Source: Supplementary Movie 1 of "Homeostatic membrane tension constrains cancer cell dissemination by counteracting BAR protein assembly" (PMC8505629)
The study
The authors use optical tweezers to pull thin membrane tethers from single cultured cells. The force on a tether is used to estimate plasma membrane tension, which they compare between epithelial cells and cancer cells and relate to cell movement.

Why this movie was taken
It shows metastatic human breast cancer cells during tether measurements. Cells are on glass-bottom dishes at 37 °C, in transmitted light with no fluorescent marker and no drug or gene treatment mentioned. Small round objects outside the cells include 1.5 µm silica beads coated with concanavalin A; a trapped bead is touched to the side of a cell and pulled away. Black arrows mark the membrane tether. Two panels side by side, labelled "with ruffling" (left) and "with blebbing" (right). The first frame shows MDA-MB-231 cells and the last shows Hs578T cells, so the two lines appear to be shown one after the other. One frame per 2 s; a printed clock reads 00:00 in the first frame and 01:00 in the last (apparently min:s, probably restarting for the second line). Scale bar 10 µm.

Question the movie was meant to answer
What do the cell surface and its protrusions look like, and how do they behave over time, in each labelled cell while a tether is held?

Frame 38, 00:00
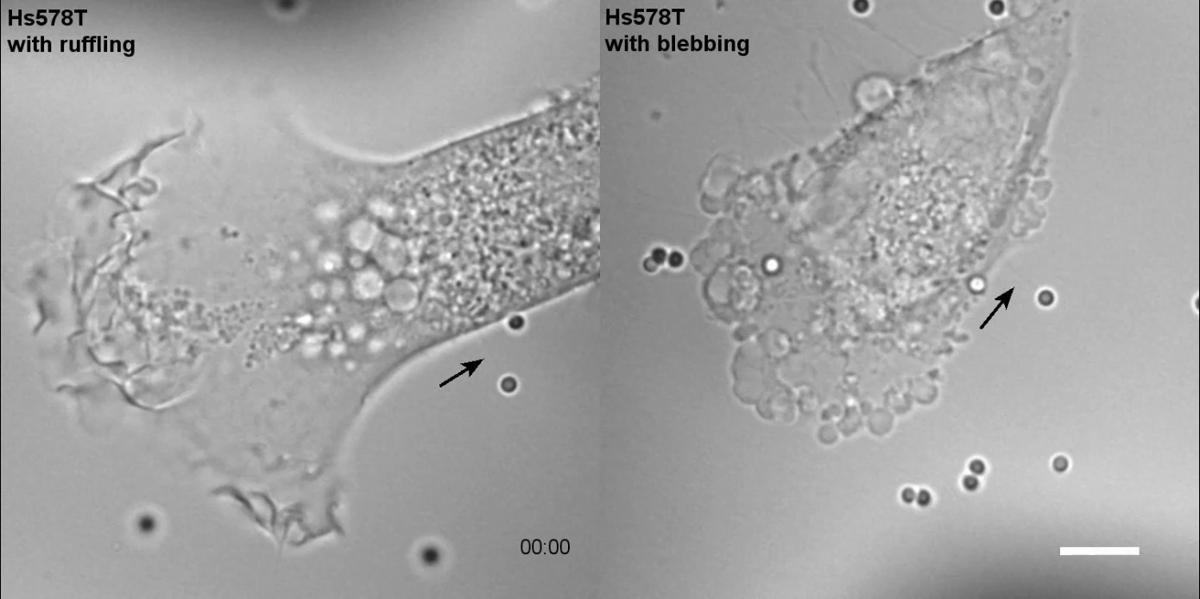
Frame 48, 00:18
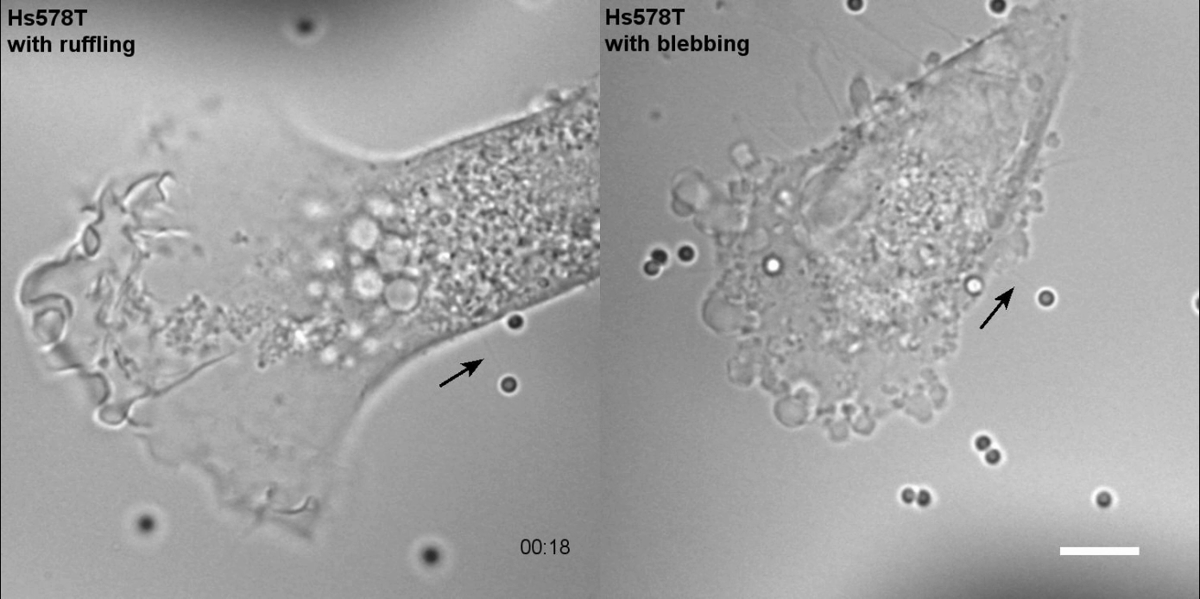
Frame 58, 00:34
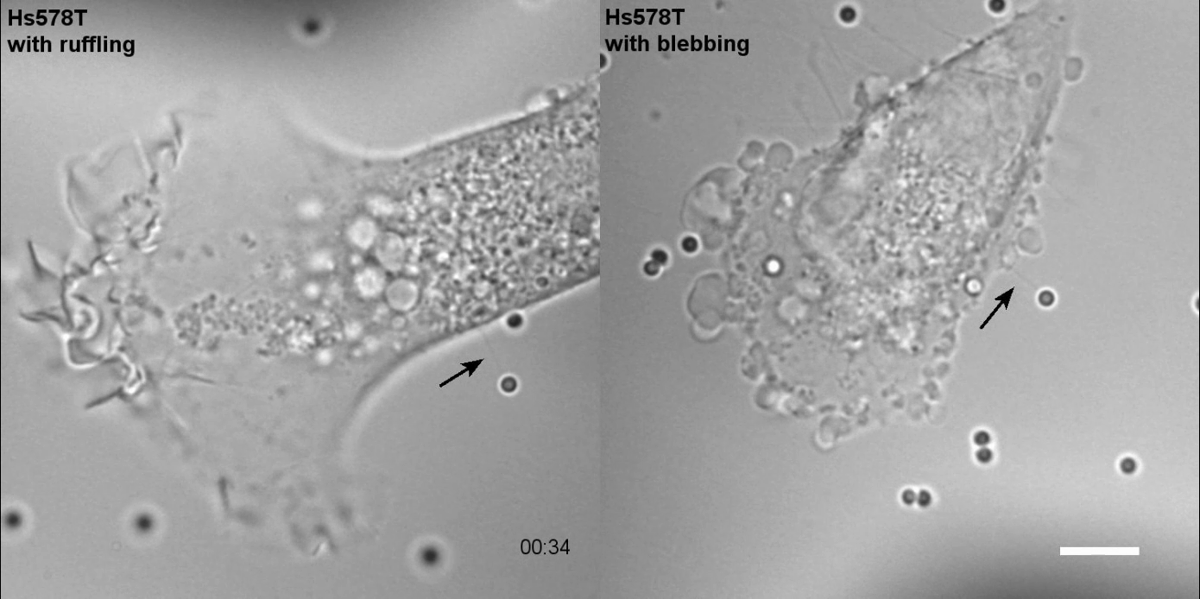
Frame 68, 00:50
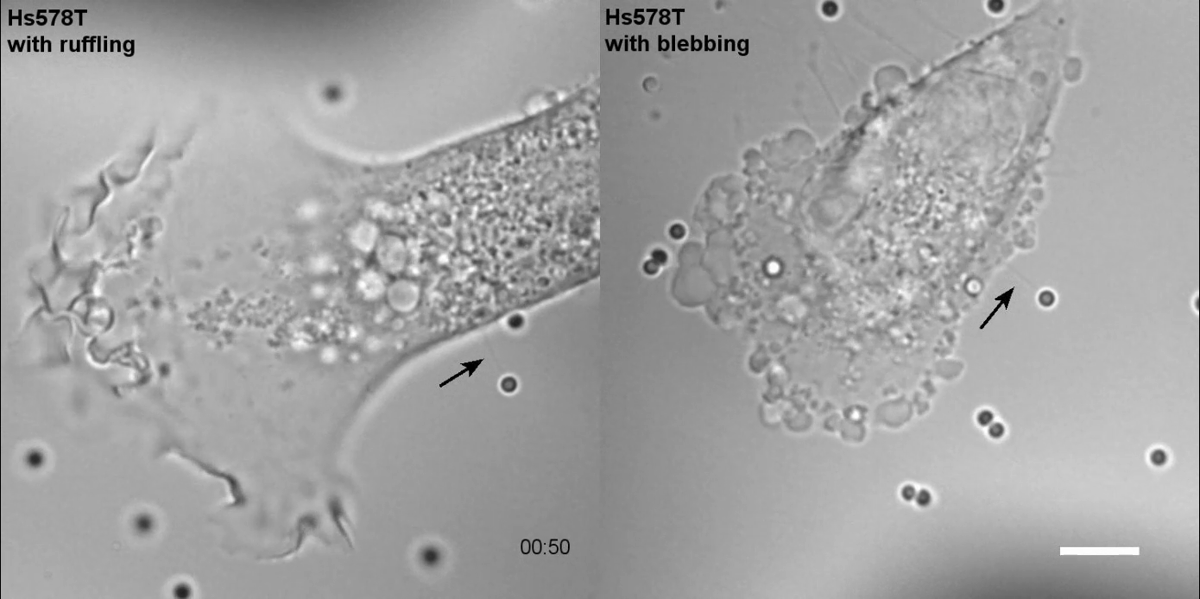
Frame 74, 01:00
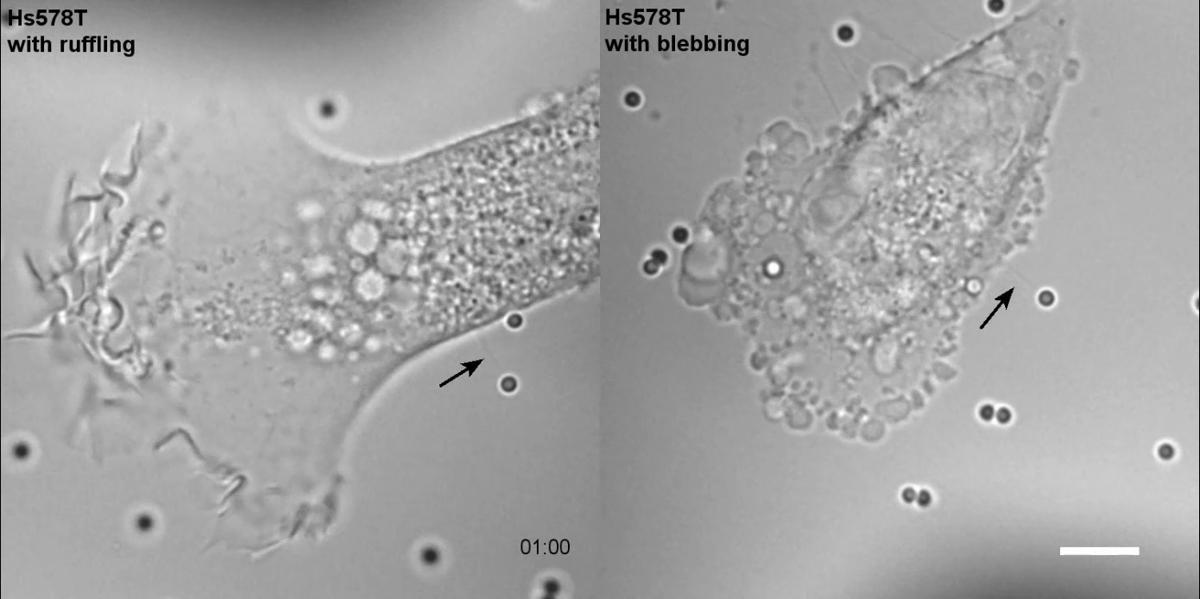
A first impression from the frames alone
New blebs repeatedly start at the border or shoulder of existing blebs, so activity passes from bleb to bleb. Frames show a small lobe on the shoulder of a flat bleb at about 00:22 becoming the large corner bleb by 00:32. The gap beside it then fills (00:36-00:42), an outer bleb bulges from the junction below (00:46), and another lobe rises on that bleb's shoulder (00:50-00:56). Random cortex failure need not place each new bleb against the last. In other blebbing cells, tearing at a bleb's edge can make blebs travel around the margin (circus movement). Inference: stress at the bleb neck or a still-soft new cortex seeds the next bleb. Crowding at one active corner could give the same impression.

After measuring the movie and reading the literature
New blebs bud beside old ones on crowded margins
In two filmed breast cancer cells, new membrane bubbles usually appear against existing ones, but the margin is so crowded that this is close to chance, with only a weak, uncertain preference for creases and no shown passing of activity from bubble to bubble.

Blebs are pressure-driven bubbles of membrane that lift off the actin cortex, swell and are pulled back. The first reader saw that at one corner of the Hs578T cell each new bleb starts on the edge of an older one, and proposed that activity passes from bleb to bleb.

Three tests this needs could not be run: blinded marking, labelled cortex, and more cells. The timing test, which could be run, did not support it.

What is seen is real. In that corner 9 of 9 marked starts touch an existing bleb: a lobe on a shoulder becomes the corner bleb (f50-57), the gap fills (f58-60), an outer bleb emerges from the junction (f64) and another lobe grows on it (f68-72). Similar budding is seen in the MDA-MB-231 cell, so 2 of 2 blebbing cells. Duplicate frames were removed, and an unannounced jump in both blebbing panels precedes the counted events.

Adjacency says little on a packed margin. About 4 s before a start, 40 of 47 starts were within 2 um of a crease between blebs, but so were 69-75% of random nearby points. The pooled median distance is shorter than chance (0.80 against 1.18 um, p=0.026) and than outlines from other times (1.11 um, p=0.020). One frame before, it is not (p=0.15). Adding 0.3 um of marking error already gives a typical p of 0.054. A weak crease preference is possible, not established.

A relay needs starts to follow neighbours in time. Shuffling times over fixed places gave no excess in Hs578T (0.31 against 0.32 expected at 8 s; at 4 s fewer than expected) and one borderline value in MDA-MB-231 (0.50 against 0.33, p=0.046), among twelve uncorrected tests. A simulated 60% relay was detected in 97% and 70% of runs on a uniform margin, so a strong relay is unlikely in Hs578T and a weak one is not excluded. Outline expansion is correlated below one bleb width, as one widening bleb would give, not at 4-7 um; MDA-MB-231 has an isolated value at 7-12 um and 12 s (p=0.020).

The best reading is crowding, perhaps with weak crease preference. The cause is untested. The source text, Fig. 1, Supplementary Fig. 1 and review passages use these cells for tether force and do not analyse bleb starts. The nearest paper opened reports concave-site blebbing in Dictyostelium; what remains new is a hint of it in one cell each of two human cancer lines. Movie 4 is too slow to test it.

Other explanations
1. Relay, each bleb triggering its neighbour (neck tearing, circus-like): about 15%. Against: with start times shuffled over fixed places, starts within 5 um of one in the previous 8 s were 0.31 vs 0.32 expected in Hs578T (p=0.67); at 4 s 0.10 vs 0.18 and median nearest distance 22.96 vs 14.00 um, opposite to a relay (p=0.99 for closeness); at 16 s 0.55 vs 0.52 (p=0.39). For: MDA-MB-231 at 8 s 0.50 vs 0.33 (p=0.046; median 4.93 vs 7.54 um, p=0.046), but not at 4 or 16 s; Hs578T median at 16 s 3.75 vs 4.64 um (p=0.082). Twelve such tests, uncorrected. Automatic events showed no clustering and were contaminated by mask flicker. Outline expansion was correlated 2.7-4.2 um away (Hs578T at 2, 4, 6 s, p=0.046, 0.014, 0.014; MDA-MB-231 at 2 s, p<0.002), under one bleb width (about 5 um), so one bleb widening gives the same signal; none at 4.2-6.9 um (all p>=0.18); at 7-12 um MDA-MB-231 was raised at 12 s (p=0.020) and 8 s (p=0.052) and low at 2 s. Power: a simulated 60% relay was detected in 97% (n=29) and 70% (n=20) of runs, a 40% relay in 77% and 52%, on a uniform margin; real power is lower. A weak relay is not excluded.
2. Artefact (focus, bead contact, splice, marking bias): about 5% for the budding itself, higher for the crease statistic. Beads lie near the corner but not at f50 or f64 starts; the splice precedes counted events.

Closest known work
PMC5532237 (passages opened), the nearest: chemotaxing Dictyostelium bleb preferentially from concave regions and on concave flanks of pseudopods. Same: possible concave-site bias. Different: organism, under agarose, flanks of pseudopods rather than creases between blebs. Left as new: only a weak, unblinded hint of the same bias in one cell each of two human breast cancer lines.
PMC4632591 (passages opened): model in which a retracting bleb raises pressure and may start another 'somewhere on the cell'. Same: blebs stimulating blebs. Different: theory, not necessarily adjacent.
PMC9037949 (passages opened): Dictyostelium blebs nucleate at cortex gaps of high membrane energy. Same question of site; no bleb-to-bleb order in the passages read.
PMC9016622 (passages opened): blebbing in MDA-MB-231; no start-site analysis in passages read.
PMC5709380, PMC7817837 (passages opened): nothing on neighbouring blebs found.
Circus movement is recalled from general knowledge; searches returned no paper demonstrating it.

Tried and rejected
First segmentation leaked between blebs, replaced. Automatic kymograph events (24 and 23) were contaminated by mask flicker and beads and showed no clustering. Start-to-notch medians per cell at 1 frame were negative; the pooled multi-lag test followed, with its 2 um cut-off chosen after seeing a check. Its claim was then lowered because small marking errors weaken it.

